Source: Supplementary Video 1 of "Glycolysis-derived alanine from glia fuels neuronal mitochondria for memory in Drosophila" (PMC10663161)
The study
The authors use olfactory conditioning, RNAi knockdown and live brain imaging in adult flies to ask how neurons of the mushroom body (MB, the olfactory memory centre) and surrounding glia use fuel molecules.

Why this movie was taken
It illustrates the pyruvate imaging method. MB neurons express the FRET sensor Pyronic (VT30559-GAL4>UAS-Pyronic). Two-photon imaging (825 nm) of the exposed brain of a living female fly, in the region of the MB vertical lobes (bundles of MB neuron axons). Top: mTFP channel; bottom: Venus channel, same field. By design, FRET from mTFP to Venus falls when pyruvate rises, so the mTFP/Venus ratio follows pyruvate. Sodium azide (NaN3, blocks mitochondrial complex IV; 5 mM final in this protocol) is added at 60 s; a "+ NaN3" label is printed. Printed clock: 1 to 599 s. No scale bar in the frames. The caption does not say whether this fly was trained.

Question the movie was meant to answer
Do the mTFP and Venus signals in MB axons change after azide is added, and if so when and how?

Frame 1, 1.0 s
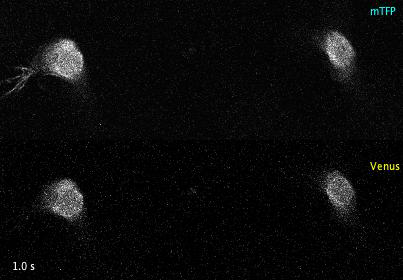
The two mushroom body vertical lobes, one per hemisphere, are at rest before azide, their axons drawing on pyruvate at whatever balance this fly maintains. Each bright profile is an optical section through a bundle of many thin Kenyon cell axons, too fine to resolve singly. The sensor fills both bundles, with clear mTFP and Venus signal in matching shapes. This gives a baseline for each lobe but no absolute pyruvate level, since display gain affects apparent brightness.

Axonal pyruvate reflects supply, from the neurons' own glycolysis and probably from fuel passed on by glia, against removal, mainly by mitochondria that import and oxidize it. Pyruvate binding to Pyronic reduces energy transfer, so a rise should brighten mTFP and dim Venus. Azide will stop complex IV; NADH should then back up and stall pyruvate oxidation. If supply continues, pyruvate should accumulate at a rate related to its prior mitochondrial use, although conversion to lactate could blunt the rise.

Beside one lobe, branching fibres appear in the mTFP channel but are essentially absent from Venus. A sensor-filled neurite should show in both, so these are probably autofluorescent tracheae, the air tubes that bring oxygen to the brain, and should be excluded from the pyruvate reading.

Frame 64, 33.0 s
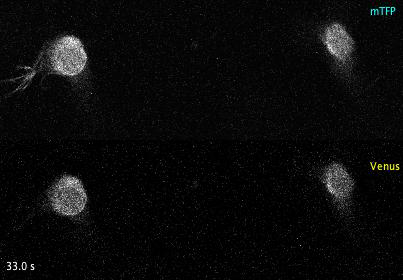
The Kenyon cell axons appear to hold their pyruvate steady in this pre-azide interval, with no sustained opposite change in mTFP and Venus in either lobe. Supply and removal are therefore probably near balance, though a constant level says nothing about how fast pyruvate is turning over, and a slow flux and a fast one would look alike. Blocking respiration is what should reveal the mitochondrial share.

The living brain does move: both lobes shift back and forth and their cross-sections change, one becoming rounder, in the same way in both channels. Muscle contractions or pumping of haemolymph probably carry the lobes slightly through the optical plane, so different parts of the axon bundles are sampled. Such motion should largely cancel in the mTFP/Venus ratio, whereas pyruvate binding should push the two signals apart.

The branching fibres move along with their lobe and stay mostly confined to mTFP, which still fits tracheae attached to the tissue.

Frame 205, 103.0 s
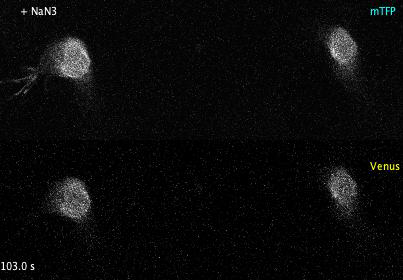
The Kenyon cell axons have not yet shown a clear pyruvate rise, about 43 s after azide was added. Venus looks slightly dimmer in both lobes by 91 to 103 s, the direction expected if pyruvate is starting to accumulate. However, mTFP does not brighten in return and also looks somewhat weaker in the lobe beside the tracheae. That lobe's outline has changed and the tracheae have faded, so tissue movement through the optical plane could explain a shared loss of signal. A small ratio change could still be hidden here.

A lag is plausible. Azide must mix into the bath and diffuse through the brain's surface glia and tissue before reaching axonal mitochondria. Complex IV block should then be quick, but pyruvate rises only as supply outruns the remaining removal. So this delay probably combines drug delivery with metabolic accumulation, and does not yet show that the axons' mitochondria consume little pyruvate.

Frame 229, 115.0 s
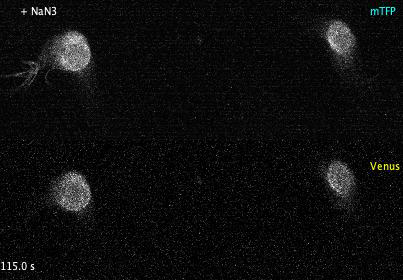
The Kenyon cell axons still show no pyruvate rise 55 s after the azide label. In both lobes mTFP and Venus change together, leaving background-corrected mTFP/Venus within about 1 to 2% of its starting value, without the opposite changes that pyruvate binding should cause. The slight Venus dimming noted earlier was shared by mTFP, so it looks like sampling of different axons rather than the start of accumulation.

From 112 s the background rises in both channels, most in Venus, across tissue that carries no sensor. A metabolic change in the axons could not do that; stray light reaching the detectors is more likely, perhaps because the preparation is being handled.

The brain jerks early in the interval, then holds somewhat steadier from about 111 s. The curled tracheal branch beside the lobe disappears and returns with these shifts, supporting movement through the optical plane. A pause this short could be chance. Azide may still be reaching the axons, or conversion to lactate may be buffering pyruvate; these frames cannot separate the two.

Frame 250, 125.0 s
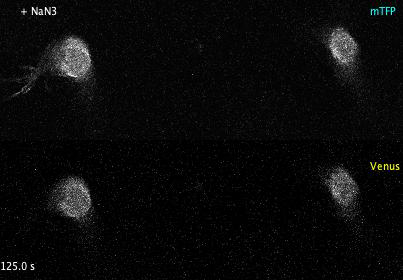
The whole brain is jolted at 116 s, the largest movement so far, while the Kenyon cell axons still show no pyruvate rise 65 s after the azide label. For a single time point the tracheae swing to a new angle, the lobe beside them becomes round and bright in both channels, and the opposite lobe is distorted; by 117 s everything is back. A shared flash like this is a different level of the axon bundle in focus, not chemistry.

The jolt falls within the raised background, which lasts until 118 s and recurs at 123 to 124 s. Together they suggest that someone is handling the preparation, possibly pipetting into the bath. That is a guess, but if azide entered the bath only now, the flat signals so far would be pre-drug baseline rather than a slow response.

The apparent Venus dimming from 124 to 125 s follows the background returning to normal: background-corrected mTFP/Venus stays within about 2% of baseline in both lobes. The usual smaller shifts continue, with the curled tracheal branch fading and reappearing, so the earlier steadiness was only a pause.

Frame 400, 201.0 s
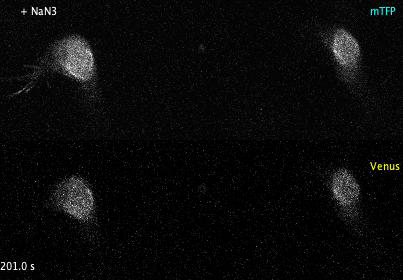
The Kenyon cell axons begin to accumulate pyruvate in this interval, about 105 to 120 s after the azide label. In the lobe beside the tracheae, mTFP/Venus leaves baseline near 170 s and is about 10% higher by 185 s. The lobe's core shows the opposite changes expected of pyruvate binding: between 160 and 185 s Venus falls about 8% while mTFP rises about 2%. The opposite lobe follows by about 180 s, reaching about 5% above baseline by 201 s. Supply is now outrunning what mitochondria can still remove.

The rise starts before the main displacement and appears when only similar lobe positions are compared, so it is not a focus effect. The long flat phase followed by a quick rise suggests that azide reached the axons late, rather than that they used little pyruvate.

From 187 s both lobes are held at the far end of their usual excursions, where earlier they stayed for only a second or so. The neighbouring lobe looks elongated and the curled tracheal branch is lost. Sustained muscle contraction or a change in haemolymph pressure could hold the brain there, which is a guess.

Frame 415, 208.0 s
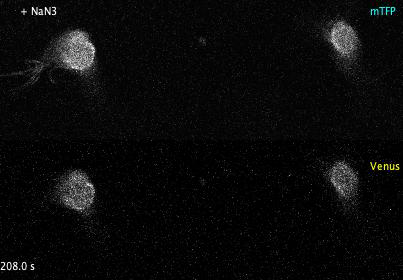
The Kenyon cell axons keep the raised pyruvate they have just gained, while the brain is released from its held position. Both lobes shift back together between 205 and 207 s, the lobe beside the tracheae becomes rounder, and the curled tracheal branch returns. Both mTFP and Venus in that lobe brighten by several per cent with the shift, as a different level of the axon bundle comes into focus.

This move tests the earlier rise. If the change in mTFP/Venus had been produced by displacement, it should reverse now. It does not: the ratio stays about 11% above baseline beside the tracheae, and remains raised, about 5 to 8%, in the opposite lobe. Pyruvate accumulation is therefore the better explanation, with movement changing only the shared brightness.

Both hemispheres moving together suggests that the whole brain is carried, probably by muscle or haemolymph pressure. The release shows that the hold was reversible, though nothing here reports what caused it.

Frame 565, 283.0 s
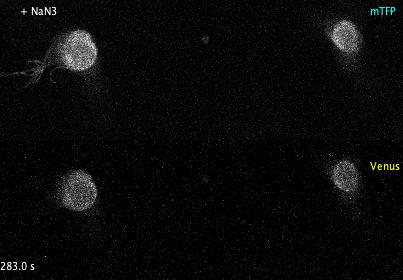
The Kenyon cell axons continue to accumulate pyruvate, but the rise is slowing. Between 208 and 283 s, mTFP/Venus climbs from about 11% to 17% above baseline beside the tracheae and from about 7% to 10% in the opposite lobe. Both reach roughly 90% of this higher level or close to it by the end, so supply and remaining removal may be approaching balance, or the sensor its ceiling.

The channel levels need care. mTFP and Venus both brighten to about 225 s and then both decline, as expected of a changing optical plane, with bleaching possible. Venus simply stays lower relative to mTFP throughout; neither channel alone tracks pyruvate here.

The brain becomes much calmer. Its second-to-second shifts fall to less than half of those at 125 to 185 s in both lobes, and the curled tracheal branch, though weaker near 233 and 258 s, is visible at both ends. Quieting soon after the pyruvate rise would fit azide depriving muscle or motor circuits of energy, but the movie does not record muscle or neural activity.

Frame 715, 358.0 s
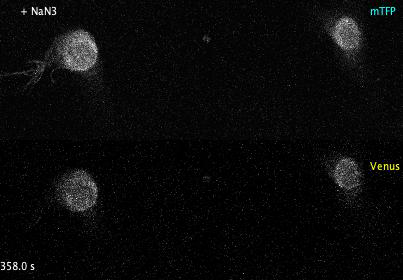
The Kenyon cell axons have nearly reached a plateau in the pyruvate signal. In the lobe beside the tracheae mTFP/Venus stays about 17% above baseline from 283 to 358 s, and the opposite lobe edges from about 10% to 12%. Both channels lose brightness together, by roughly 11% beside the tracheae and less in the opposite lobe, so this loss is mostly a shift of plane or bleaching rather than more pyruvate binding.

Two readings fit the plateau. Pyruvate itself may have levelled off, with lactate formation draining it and regenerating NAD+. Or Pyronic may be nearly saturated: purified sensor changes its ratio by only about 20 to 24% (PMC3897509), and earlier work on these lobes interprets the azide plateau as saturation (PMC5465319). In the second case pyruvate could still be rising unseen.

The brain stays calm, with smaller shifts than in the previous interval. The faint tracheal signal in Venus is not new and weakens along with the tracheae in mTFP, consistent with broad autofluorescence leaving focus.

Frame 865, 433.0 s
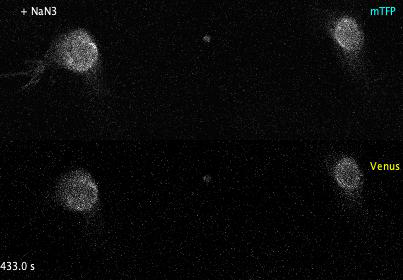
The Kenyon cell axons hold the raised pyruvate signal without further rise from 358 to 433 s: mTFP/Venus stays about 16 to 17% above baseline beside the tracheae and about 12% in the opposite lobe. A balance of supply against lactate formation and saturation of the sensor both remain possible. Either way, pyruvate has not fallen back into the sensor's lower range, so any slowing of glycolysis has not yet let it drain.

mTFP and Venus keep dimming together, by about 8% beside the tracheae and less opposite. Focus drift explains at least part of this. The curled tracheal branch is lost at 395 s, faintly back at 408 s and gone again by 421 s, while a small midline spot grows brighter in both channels. A brighter edge also becomes more distinct in the lobe beside the tracheae, in mTFP and faintly in Venus; a shared change argues against local pyruvate and for a different level of the bundle.

The lobes otherwise barely move sideways, so the calmer state persists, though its link to azide remains unproven.

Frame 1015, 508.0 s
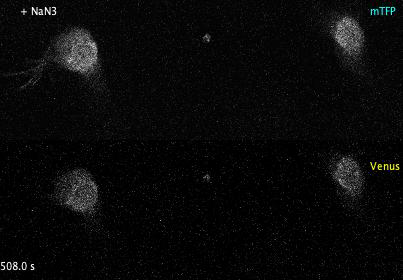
The Kenyon cell axons hold the same pyruvate plateau to 508 s, about 450 s after the azide label. mTFP/Venus is about 16 to 18% above baseline beside the tracheae and about 12% in the opposite lobe, a change no larger than its fluctuations. Venus is slightly weaker by 495 to 508 s, but mTFP weakens in nearly the same proportion, so this dimming is not evidence of more pyruvate binding.

The persistence matters: respiration remains blocked enough, and glycolysis active enough, to keep pyruvate high for minutes. Because the sensor may be close to saturation, stable signal does not prove stable pyruvate.

The bright edge seen at 433 s fades by 458 s, so it reflected the plane sampled rather than lasting local chemistry. The lobe beside the tracheae shows a brighter round core with a dimmer flank in both channels. These could be neighbouring α and α′ axon bundles with different sensor levels, which is a guess.

Both bundles keep their outlines and sensor, so azide has caused no visible axon breakdown, though that does not show normal function.

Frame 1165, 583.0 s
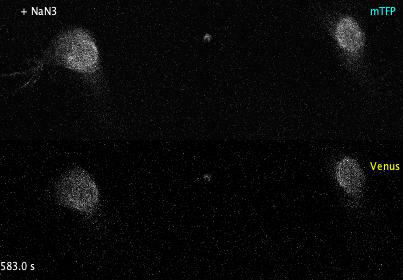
The Kenyon cell axons keep the pyruvate plateau to 583 s, more than eight minutes after the azide label, with mTFP/Venus about 18% above baseline beside the tracheae and 12% opposite. Both channels dim by a further few per cent together. Glycolytic supply is probably still replacing what lactate formation and any remaining removal take away, or the sensor is near its ceiling.

Other causes of a raised ratio fit the time course less well. Gradual Venus bleaching should raise the ratio steadily from the start, whereas it was flat, rose within about two minutes and then levelled while both channels kept dimming. Blocked respiration may acidify the axons, and Venus is generally the more pH-sensitive partner, but Pyronic's response to pyruvate is little affected across the physiological and pathological pH range (PMC3897509). A modest acid contribution cannot be excluded without a pH control.

The brighter core and dimmer flank beside the tracheae persist, which fits stable axon subdivisions, while the core's bright edge varies with small focus shifts. The lobes are mostly calm apart from a brief shared jolt near 510 s, and both bundles retain their sensor and outline.

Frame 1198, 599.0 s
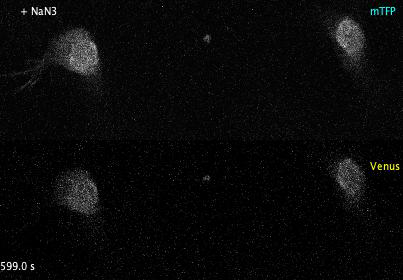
The Kenyon cell axons end the recording with pyruvate signal still raised, about nine minutes after the azide label. From 583 to 599 s neither channel changes beyond noise, and mTFP/Venus remains about 18% above baseline beside the tracheae and 12% in the opposite lobe, with no sign of recovery.

The brain still moves: both lobes shift together at 589 s and are largely back a second later, while a small midline spot present in both channels dims and recovers. Azide has therefore reduced, at most, but not abolished whatever drives this motion.

Over the whole movie, the axons' response has three phases: a flat ratio to about 165 s, a rise that is fastest near 170 to 185 s and mostly complete by 260 to 285 s, and a plateau to the end. Pyruvate supply outran blocked mitochondrial use until removal caught up or the sensor saturated. The plateau alone cannot size the mitochondrial share; the initial slope is more informative, although azide-stimulated glycolysis would add to it. An azide-free control is still needed.

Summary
Kenyon cell axons draw pyruvate from their own glycolysis and probably from glial fuel, and their mitochondria oxidise it. Blocking complex IV should stall oxidation, so pyruvate should rise unless lactate formation or falling supply compensates. Pyronic reports a rise as weaker Venus relative to mTFP.

Background-corrected mTFP/Venus stays within about 2% of baseline in both vertical lobes until about 165 s, long after the azide label appears at 60 s. It then rises: beside the tracheae from about 170 s, reaching about 10% above baseline by 185 s and 17% by 283 s; in the opposite lobe by about 180 s, reaching 10 to 12%. Both lobes stay near those levels to 599 s. After about 225 s both channels dim together, probably through focus drift and perhaps bleaching, without changing the plateau. Both lobes kept their sensor and general form.

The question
Yes. The signals change after azide, as expected for pyruvate accumulation, but with a delay. At the onset, between 160 and 185 s, the two channels briefly move in opposite directions in the core of the lobe beside the tracheae: Venus falls about 8% and mTFP rises about 2%. The change is hard to see by eye because movement and shared dimming alter both channels. It is not a focus effect, since it appears at matched lobe positions and survives the brain's return at 205 to 207 s. Half of the final rise is reached near 180 s in one lobe and 205 s in the other, and about 90% by 260 to 285 s.

The plateau may be a new balance between supply and lactate formation, or saturation of Pyronic, as earlier work on these lobes assumed (PMC5465319). That work also described a rapid response to 5 mM azide, so the delay of roughly 110 s is notable. A field-wide background rise at 112 to 118 s and 123 to 124 s, with a violent one-frame jolt at 116 s, suggests handling of the preparation. Azide may have entered the bath then, which is a guess; the printed label says 60 s. The acquisition log would settle it. Acidification could contribute, and a pH-matched or pyruvate-insensitive sensor would test this.

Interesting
1. From 187 to 205 s the brain is held at the far end of its usual excursions, then released, and its second-to-second motion falls to less than half. This closely follows the pyruvate rise. Anoxia makes neurons in the fly brain depolarise, with a surge of extracellular potassium (PMC3236231), so azide might cause a burst of motor output followed by silence. I am confident of the hold and the quieting, but not of their cause. Simultaneous muscle or voltage recording, with a vehicle control, would test it.

2. The lobe beside the tracheae responds slightly earlier and more strongly than the other (about 17 to 18% against 12%). Azide may have arrived unevenly, resting pyruvate may differ, or out-of-focus signal may dilute the response. The difference in plateau is clear here, but one fly cannot show that it is biological. Several flies, with saturating pyruvate at the end, would test it.

3. A small midline spot is barely detectable at 1 s but distinct in both channels by 433 s, as the curled trachea fades. Both probably reflect slow drift of the optical plane. The lobes also drift sideways from the start, before the azide label, so swelling caused by azide is not needed to explain it. The spot's identity is unknown; z-stacks in flies with and without the sensor would help.

